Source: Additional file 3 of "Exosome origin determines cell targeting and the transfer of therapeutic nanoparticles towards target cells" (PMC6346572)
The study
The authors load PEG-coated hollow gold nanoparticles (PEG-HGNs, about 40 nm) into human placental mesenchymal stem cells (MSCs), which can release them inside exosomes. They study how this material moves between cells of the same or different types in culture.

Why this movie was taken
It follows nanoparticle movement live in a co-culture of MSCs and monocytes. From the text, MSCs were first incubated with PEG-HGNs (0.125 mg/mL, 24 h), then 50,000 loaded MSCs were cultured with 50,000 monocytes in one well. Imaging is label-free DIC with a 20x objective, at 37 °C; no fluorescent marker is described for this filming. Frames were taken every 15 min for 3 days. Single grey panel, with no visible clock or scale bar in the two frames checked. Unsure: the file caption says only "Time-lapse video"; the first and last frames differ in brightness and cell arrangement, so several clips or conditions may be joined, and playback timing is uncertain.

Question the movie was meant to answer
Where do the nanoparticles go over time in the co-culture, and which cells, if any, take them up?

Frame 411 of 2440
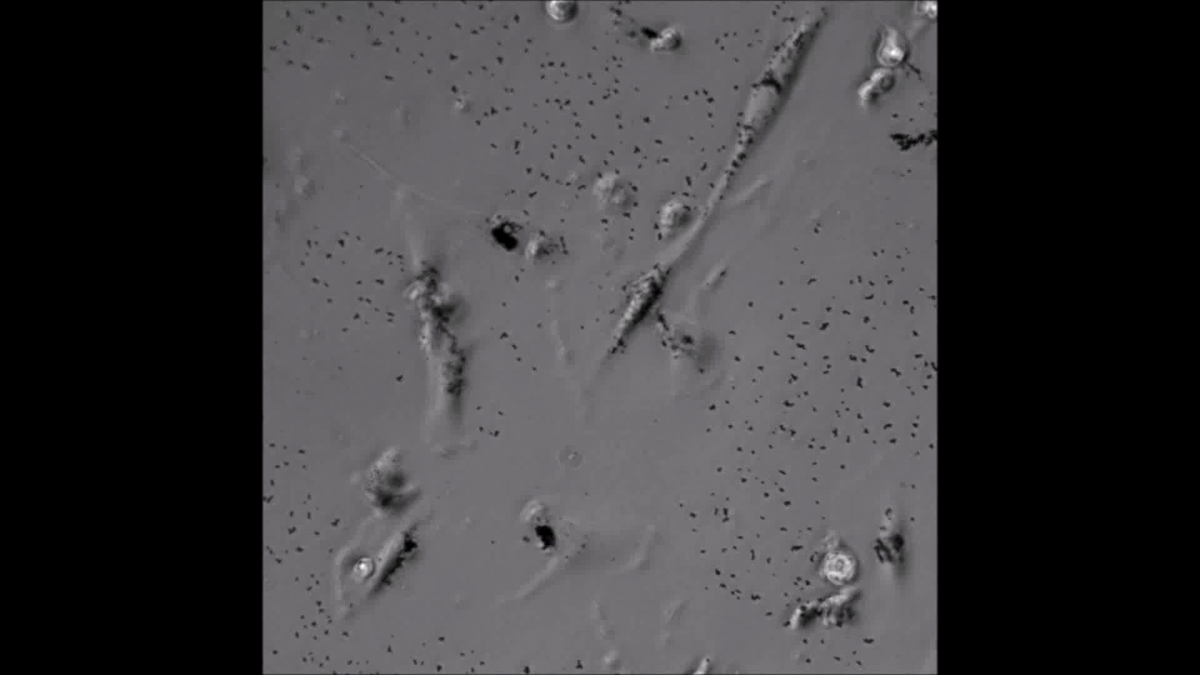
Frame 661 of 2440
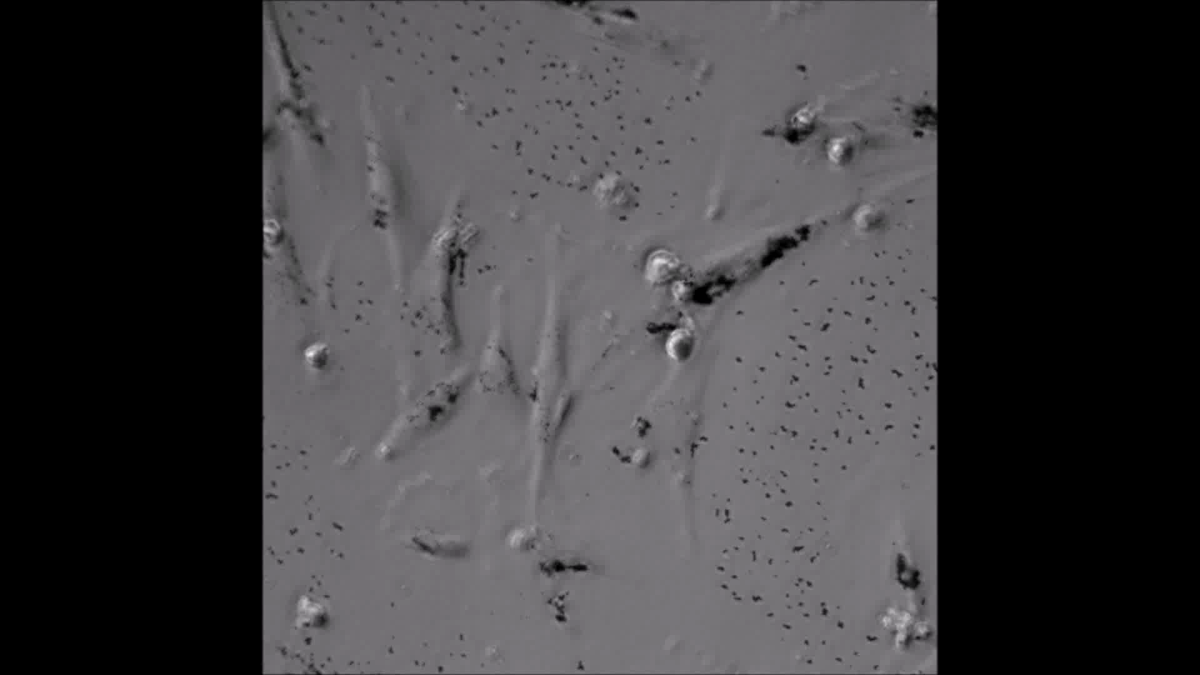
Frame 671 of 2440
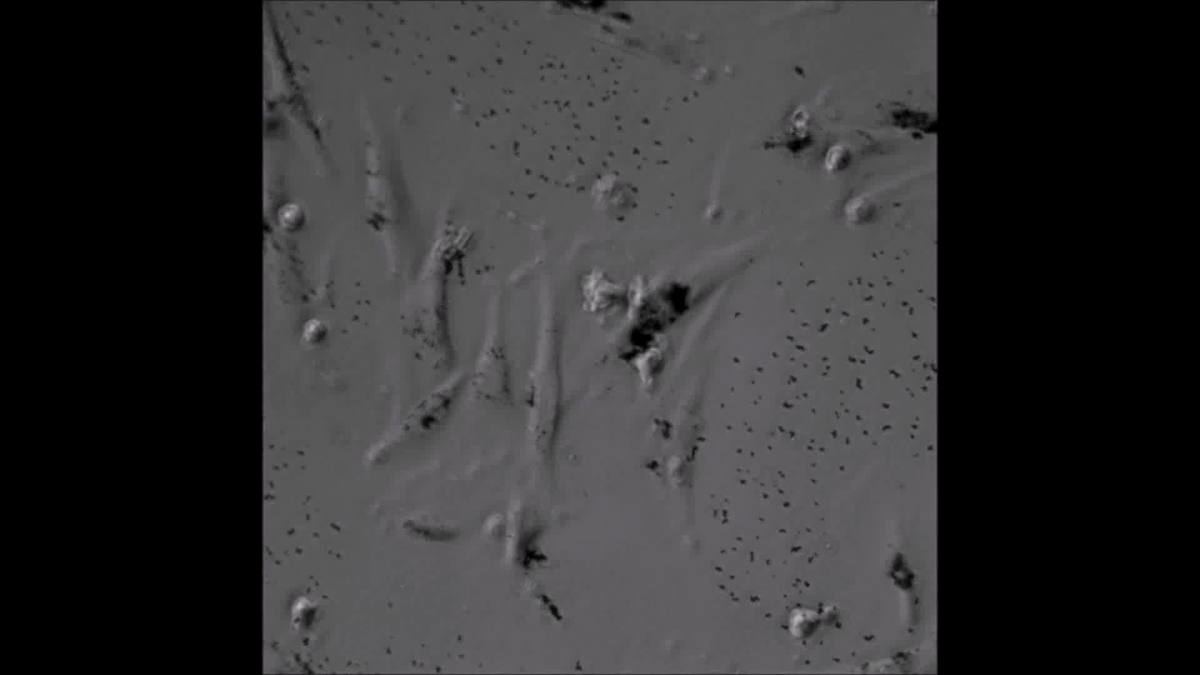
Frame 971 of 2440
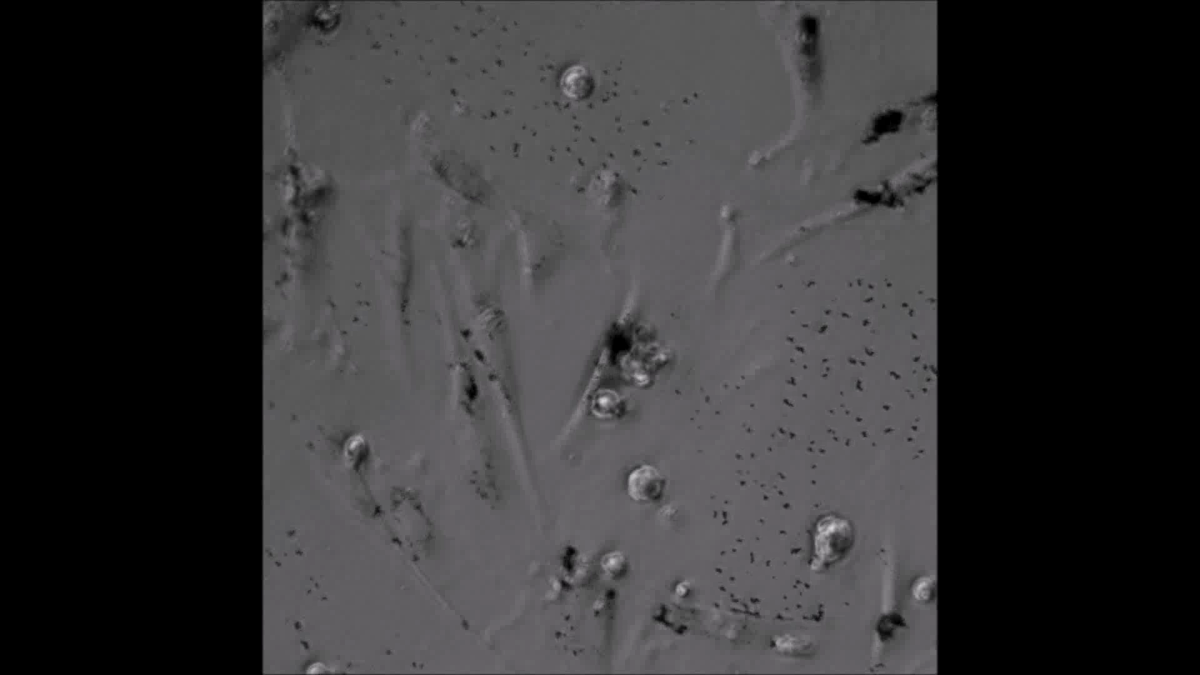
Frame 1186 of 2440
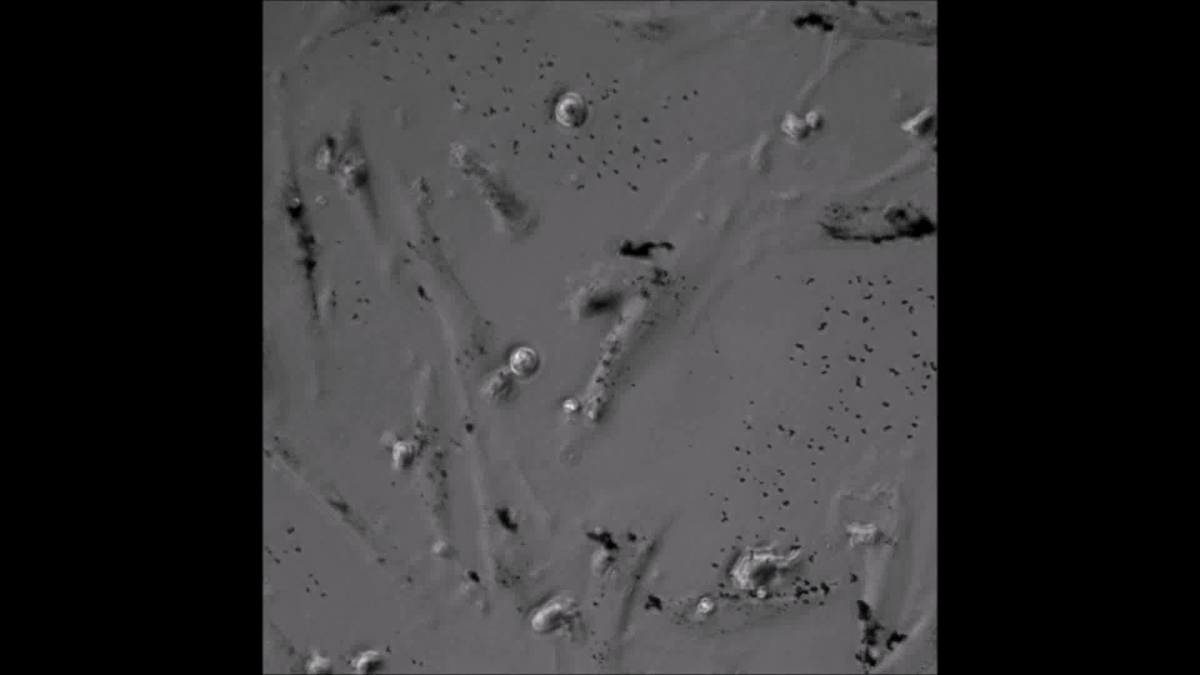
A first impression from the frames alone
Spread cells strip the carpet, whereas refractile roaming cells cross it and leave most specks behind. Seen: cleared ground expands where spread, spindle-shaped cells travel. Round or lobed refractile cells cross or sit in the remaining patches while most specks hold position. Established knowledge: motile cells on particle-coated surfaces leave phagokinetic tracks. Inference: collection probably depends on firm adhesion and traction, so MSCs would be the main scavengers and monocytes, the expected phagocytes, would collect little. This would be a label-free functional difference between the cell classes, although late patch erosion involved both.

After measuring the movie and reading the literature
Spread cells sweep up gold; round cells rarely
In one filmed dish dusted with clumps of gold nanoparticles, the clumps were lost in 220 of 387 passes by flat, spread-out cells but in only 20 of 212 passes by round, bright cells.

No cell marker, contact image, inhibitor or second carpeted movie exists here, so cell identity and mechanism could not be tested. What follows concerns cell shape in one field.

Gold particles appear on the floor during the film: the first frames are clean, and by about frame 106 black specks cover the open ground. Spread spindle cells travel through them, blacken and leave bare ground, while small bright round or lobed cells wander across the remaining patches.

I followed single specks and asked whether each survived being covered. Refractile cells lost 20 of 212: compact ones 11/140 in brief contacts, 3/24 in longer and 2/6 in the longest, lobed ones 4/42. Dull or elongated spread cells lost 220 of 387: 95/203, 97/146 and 28/38. A cruder mask gave 8% against 42%, bootstrap difference 23-44 points. Specks far from any cell rarely vanished (35/1806). One lobed object dragging a black clump crosses a patch at frames 691-716 and leaves most specks.

Several measurements go the other way. Deep but brief contacts differ little under the cruder mask (27/138 against 12/93), although contacts of 3-10 samples still do (95/144 against 2/21). Ambiguous bright objects lost only 10/94. Uncovered specks near cells lost 287/1548, so thin lamellae are missed and spread-cell contact is underestimated. Refractile cells remove some specks: 14/114 deep against 1/74 at the rim, and 3 of 4 under long residence by one round cell, though 0 of 3 under shorter residence. Their dark content also rises. The safe claim is that spread cells strip specks during sustained contact and refractile cells usually do not.

The source paper complicates the idea that monocytes collect little. Its legend assigns file 2 to simultaneous addition and file 3 to transfer among MSCs, but the footage suggests the reverse; I infer swapped labels. With simultaneous addition monocytes held more gold than MSCs at 24 h and slightly less at 48 h. They may feed from suspension.

Clearing of settled particles by migrating cells is known: spreading cells clear microparticles, and a cited 2013 study describes cells vacuuming gold; macrophages clear silica, with traction and amoeboid modes discussed; phagokinetic assays rest on it. Eight searches found no same-dish MSC-monocyte comparison. This is a new case of a known kind, useful mainly as a warning that settled aggregates can confound uptake and exosome-transfer readings. Labels and contact imaging would decide the rest.

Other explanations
1. Cell state rather than type (about 45% that it contributes; compatible with the above): rounded MSCs, dying cells and monocytes are pooled as refractile, and a spread macrophage would be pooled as spread. For: refractile objects differ in size and some carry black cargo. Against: most clearing is by long spindle cells. No label decides it.
2. Refractile cells floating or riding above the floor (about 40%; a version of the best explanation): DIC gives no height, so 'leave behind' may mean 'never touched'.
3. Monocytes feed from suspension or are already full (about 30% contribution): with simultaneous addition Fig. 4a shows monocytes about 2.55 ug gold against about 1.4 in MSCs at 24 h, and about 1.8 against 2.05 at 48 h (read off bars). Consistent with equal total uptake by another route; against poor scavenging.
4. Contact time alone (about 20%): loss rises with duration in spread cells (47, 66, 74%) and in refractile ones (8, 12, 33%; n = 140, 24, 6). At 3-10 samples the gap is still 66% against 12%, but missed lamellae make the matching imperfect.
5. Segmentation or registration artefact as main cause (about 10%): the brief-contact gap depends on classification. The far-speck control and direct views argue against this for longer contacts.

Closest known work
Nearest opened: PMC5691206 (passages). Cells spreading from an aggregate clear a microparticle carpet and fill with particles; it cites Yang et al. 2013 'Nanovacuums' (not opened), in which single cells vacuum-clean sedimented gold nanoparticles and leave particle-free trails. Same: clearing of settled particles by migrating spread cells. Differs: no monocyte co-culture.
PMC8400431 (passages opened): RAW 264.7 macrophages clear adsorbed silica monolayers except the 35 nm ones; mesenchymal traction versus amoeboid migration is discussed. Same: the traction idea. Differs: the phagocytes do clear; particle size is varied, not cell class.
PMC2195451 (passages opened): phagokinetic bead screen, citing Albrecht-Buehler 1977 (not opened); clearing depends on how firmly beads stick. Differs: no mixed culture in the passages read.
PMC6351679 and PMC8911762 (search openings only): administration and sedimentation of gold alter uptake.
Eight searches in all gave no same-dish comparison of MSCs and monocytes clearing settled gold. Left as new: only that comparison by cell shape, in one field.

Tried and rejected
Total speck count as a clearing measure, dropped after about frame 1200 because internalised specks are counted. A brightness-only mask mislabelled bright ridges of spindle cells as refractile and was replaced by compactness plus brightness. The first 'other cells' class mixed spread and lobed refractile cells; it was split in a check, which raised the contrast but left an ambiguous class that loses few specks (10/94). Pooled uncovered background (8%) proved to mix 2% far and 19% near cells. Depth under the mask was tried as a measure of contact and did not behave as expected for spread cells: brief loss was higher at the rim than deep. Whole-patch phase correlation failed late. The resident-cell analysis has too few specks to conclude from.

